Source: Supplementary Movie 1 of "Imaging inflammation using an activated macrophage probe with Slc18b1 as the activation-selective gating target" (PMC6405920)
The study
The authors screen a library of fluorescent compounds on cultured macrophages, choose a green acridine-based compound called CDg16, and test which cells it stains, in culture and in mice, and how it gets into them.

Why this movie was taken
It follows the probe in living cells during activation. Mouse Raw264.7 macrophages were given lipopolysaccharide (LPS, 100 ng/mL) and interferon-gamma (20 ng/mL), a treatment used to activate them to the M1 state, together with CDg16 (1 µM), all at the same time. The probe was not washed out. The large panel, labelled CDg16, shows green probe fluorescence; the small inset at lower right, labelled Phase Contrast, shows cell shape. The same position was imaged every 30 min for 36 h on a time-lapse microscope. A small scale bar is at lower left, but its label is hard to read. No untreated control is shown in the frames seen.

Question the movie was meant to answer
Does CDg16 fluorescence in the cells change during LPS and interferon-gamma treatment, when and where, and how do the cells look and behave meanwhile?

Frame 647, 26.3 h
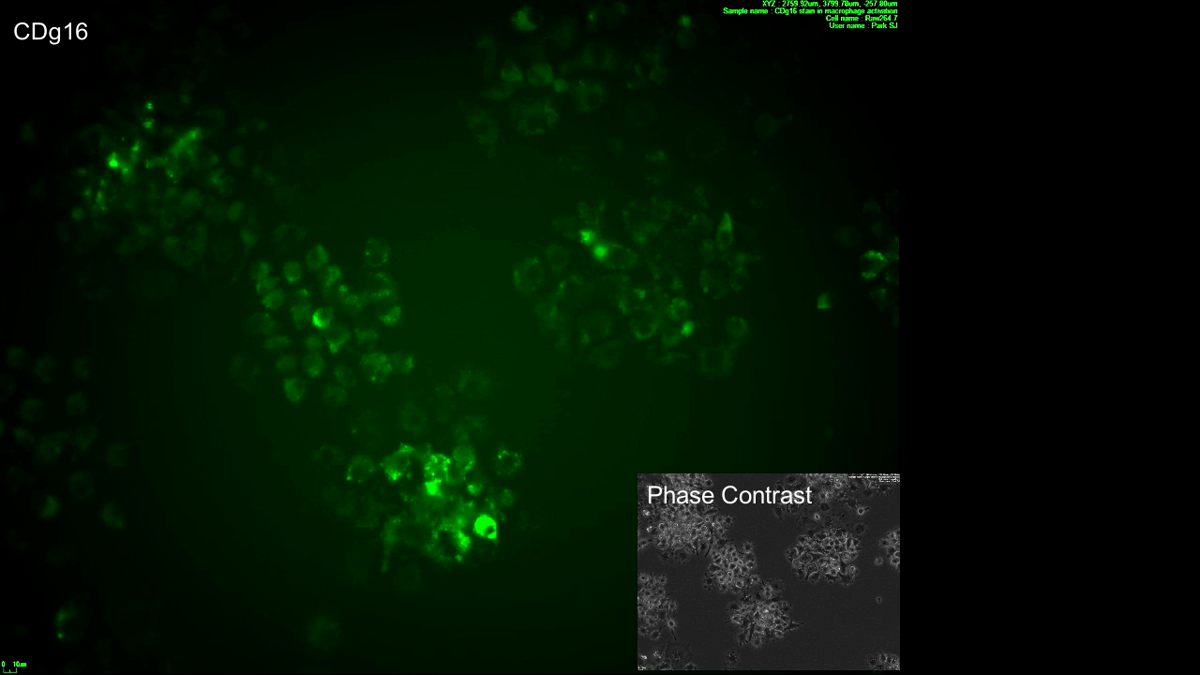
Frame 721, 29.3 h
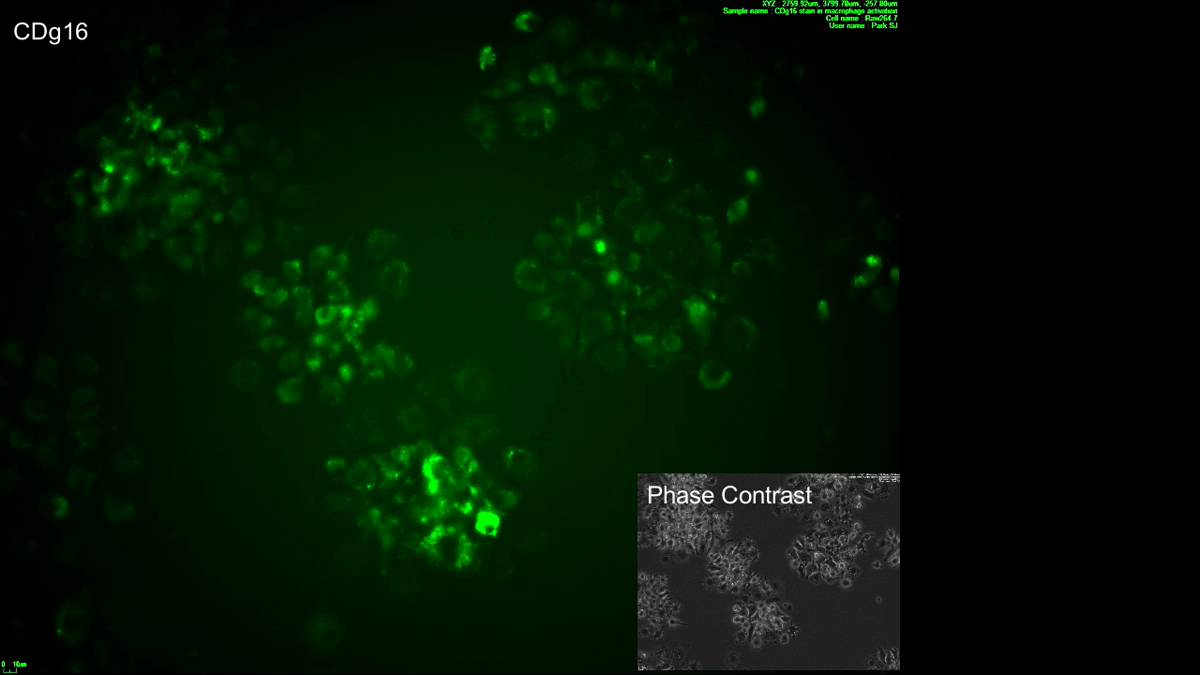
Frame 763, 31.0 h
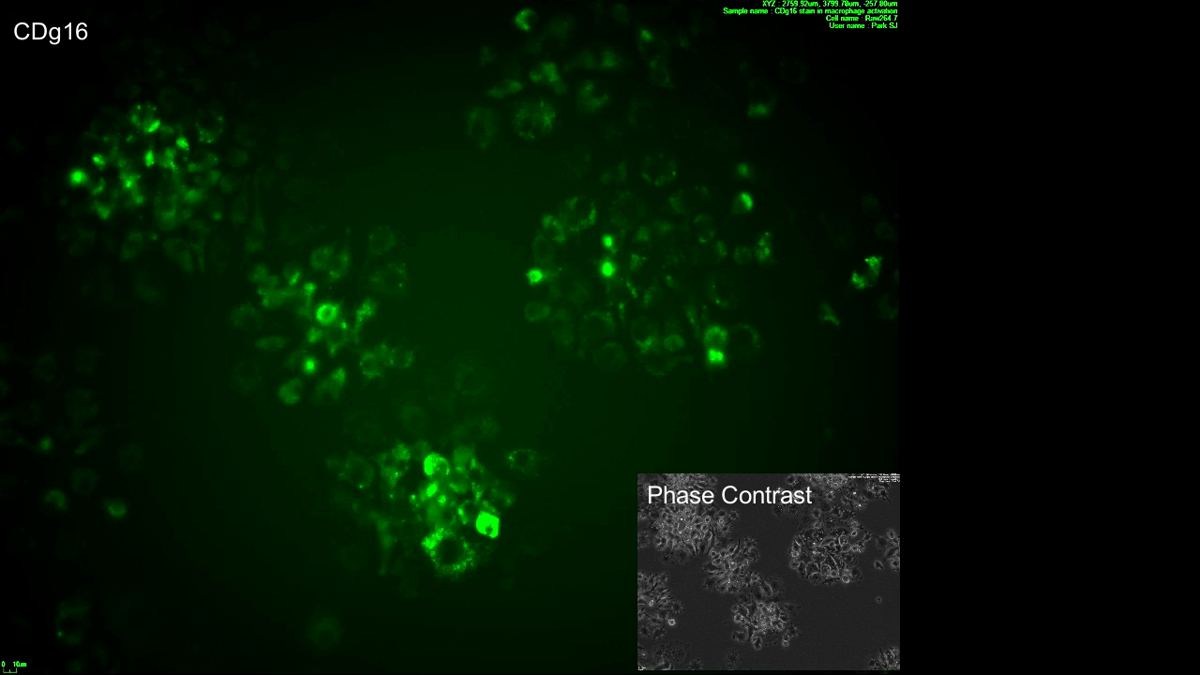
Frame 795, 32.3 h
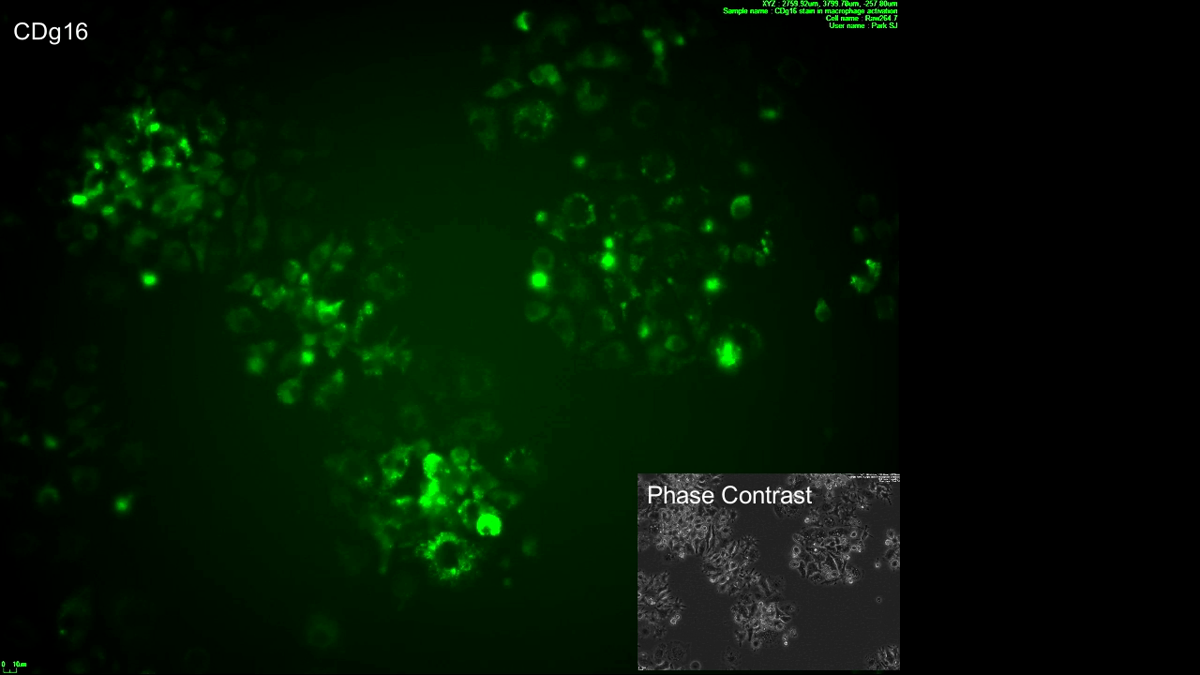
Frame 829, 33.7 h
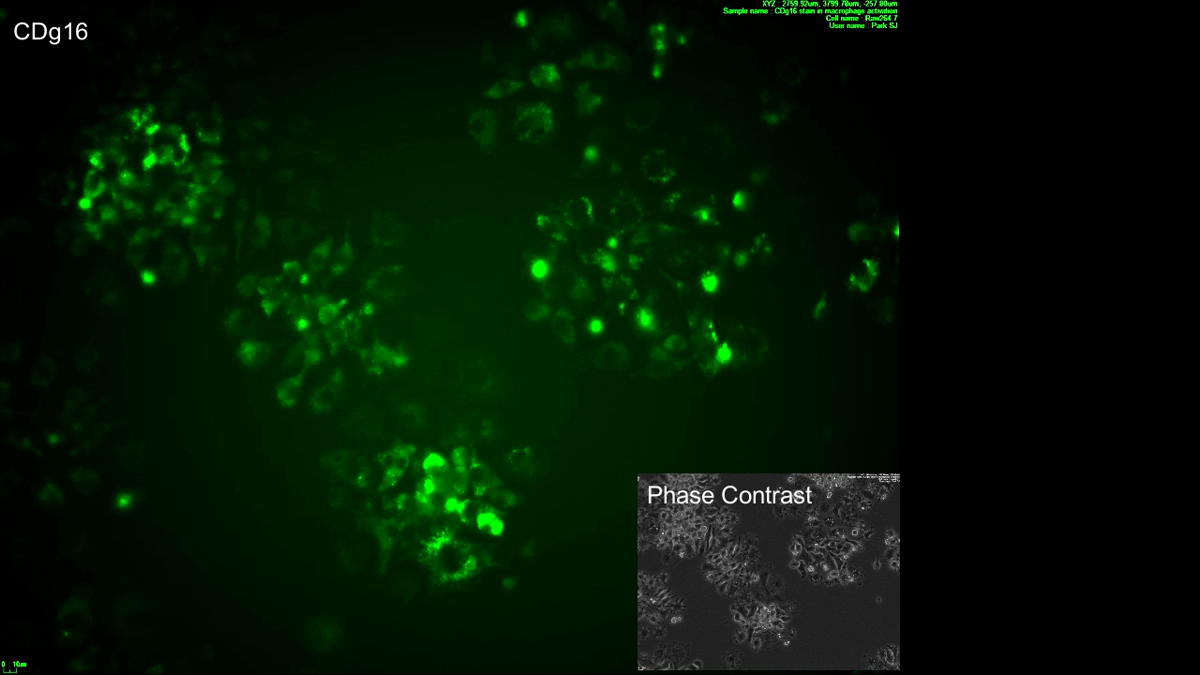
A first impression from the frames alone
A cell switches from a ring of vesicle-like points to a nearly uniform fill, yet holds its dye and reshapes for about ten hours. Seen: the cell has discrete points around a dark centre at 22-23.6 h, becomes intensely filled between about 24.3 and 25.0 h with total signal about doubling, then keeps a small sharp dark hole. It later becomes lobed, elongates, and opens to a crescent by 36 h. Inference: a quick change from points to fill with a signal gain could be dye leaking from acidic vesicles into the cytoplasm and losing self-quenching, without the outer membrane failing. Established: lysosomal membranes can leak in stressed macrophages, and concentrated basic dyes often self-quench. Clipped brightness could hide points that are still there, and overlap with a second loaded cell is possible. The dark hole could be nucleus, vacuole or an engulfed cell.

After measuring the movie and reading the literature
One macrophage brightens until the picture clips
In one macrophage, dye that seemed to flood suddenly out of small vesicles in fact brightened over three to four hours until the picture overexposed, so the movie cannot show whether the dye ever left the vesicles.

The first reader saw a macrophage change, in about 40 minutes, from a ring of dye points to a nearly uniform fill, and suggested dye had escaped from vesicles. Two limits come first. This is one cell in one movie without an untreated control, and its brightest part is clipped, so where the dye sits inside that part cannot be seen.

The cell is real. It lies at the right margin of the lower island and runs from a beaded ring at 18.7-23 h to a bright crescent that lasts to 36 h. The sudden switch is not. The file holds 109 distinct images, so the supposed switch spans three. Total signal is level until 23 h and then climbs to 28 h, with a 10-90% rise of 3.7 h; a step fits poorly. Areas above four grey levels, which clipping cannot slow, give 3.3-3.5 h.

Nor is it a uniform fill. Clipped pixels spread outward from a patch beside a dark centre, beads on the far side remain separate at 25.0-25.7 h, and the centre does not flood. Brightening the earlier image two- to threefold and clipping it gives a similar merged patch.

The simplest account is continued loading of crowded vesicles beside the nucleus, overexposed on display. The paper supports the ingredients: CDg16 sits in vesicles, and its still images include bright patches beside nuclei. Its 36 h panel shows this very crescent, without comment.

One test went the other way. A model that also spreads a quarter to a half of the signal evenly over the cell matches later grey levels better than brightening alone (rms 4-6 against 9-18). It has more free parameters and would also fit blur, thickening or more vesicles, so it is not evidence of leakage in itself. It does mean that slow partial leakage cannot be dismissed. A second, overlapping cell is also possible; another bright body joins at 34.7 h and shapes the late outline.

I first thought that this cell gained dye unusually fast. That is withdrawn: most other bright tracks showed larger relative gains, though most of those tracks hop between bodies and cannot be trusted.

Known work gives ordinary precedents: activated macrophages expand lysosomal capacity and can gather lysosomes near the nucleus, while acridine orange shows what leakage looks like. None was tested here. What survives is a gradual brightening of one cell, of low interest.

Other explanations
1. Dye leaking from vesicles with loss of self-quenching (reader's idea), about 15%, raised from 6% because the partial-spread model fits better. For: total signal rises; acridine orange brightens green in the cytosol on leak (PMC10459729). Against: gradual and one-sided, beads persist at 25-26 h, dark centre not flooded; CDg16 was lost from fixed, permeabilised cells (Supp. Fig. 16), though that also removes the outer membrane barrier. CDg16 self-quenching: no data found in what I read.
2. A second loaded cell or remnant overlapping or being engulfed, about 17%. For: crowded margin, patches touching the cell's upper left at 23-24 h, a second body joining at 34.7 h. Against: no incoming body resolved at 24-25 h; the phase inset is too coarse to decide.
3. Rounding or death with diffuse stain, about 6%. For: cells stained after fixation are cytosolic (Supp. Fig. 15b); some bodies elsewhere become bright discs at 30-34 h, near round bright objects in phase. Against: this cell keeps a crescent with a hole and no distinct phase-bright body; phase peak values themselves did not separate them.
4. Focus, gain or illumination jump, about 2%. Against: empty background stays 22-23.5 and neighbouring regions change smoothly.

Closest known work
Nearest: PMC6405920 (opened; source). Same movie and crescent cell in Fig. 1d; vesicular CDg16 accumulation. Left as new: only the hourly course of one cell, without a mechanism.
PMC6913987 (opened, passages): LPS expands endo-lysosome volume and holding capacity in RAW and primary macrophages; same direction, but other tracers and within about 2 h.
PMC10354229 (opened, passages): endo-lysosomes cluster near the nucleus in activated phagocytes through RUFY3; same geometry, but LPS-activated RAW cells did not raise rufy3.
PMC10459729 (opened, passages): acridine orange leak raises green cytosolic signal; the proposed pattern, with a different dye and an added inducer; warns of green saturation.
PMC9550770 (not opened, abstract opening only): M1 probe CDr17 through GLUT1.

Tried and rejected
Against my reading: the brighten-and-clip model fits worse than the partial-spread model (rms 9-18 versus 4-6), so the quantile match in a check does not discriminate.
Earlier claim of an unusually fast gain: withdrawn. It rested on area averages of neighbours. Among 13 bright-body tracks (1 and 7 share an early path), 9 of the 12 others had a larger best 4-h ratio than this cell (3.0-18.6 versus 2.5), but 8 of those 9 tracks jump between bodies, and the ninth starts from near-zero signal, so neither claim holds.
Halo light as an unclipped measure of total signal: failed, contaminated by a neighbour (rose at 22 h and fell again).
Hidden intensity in red and blue: none. Single step: rejected. Focus or gain jump: rejected. First phase registration was wrong, redone with the 900-px panel (correlation 0.56). Bead counts too noisy to date bead loss. Phase peak values did not separate cells.

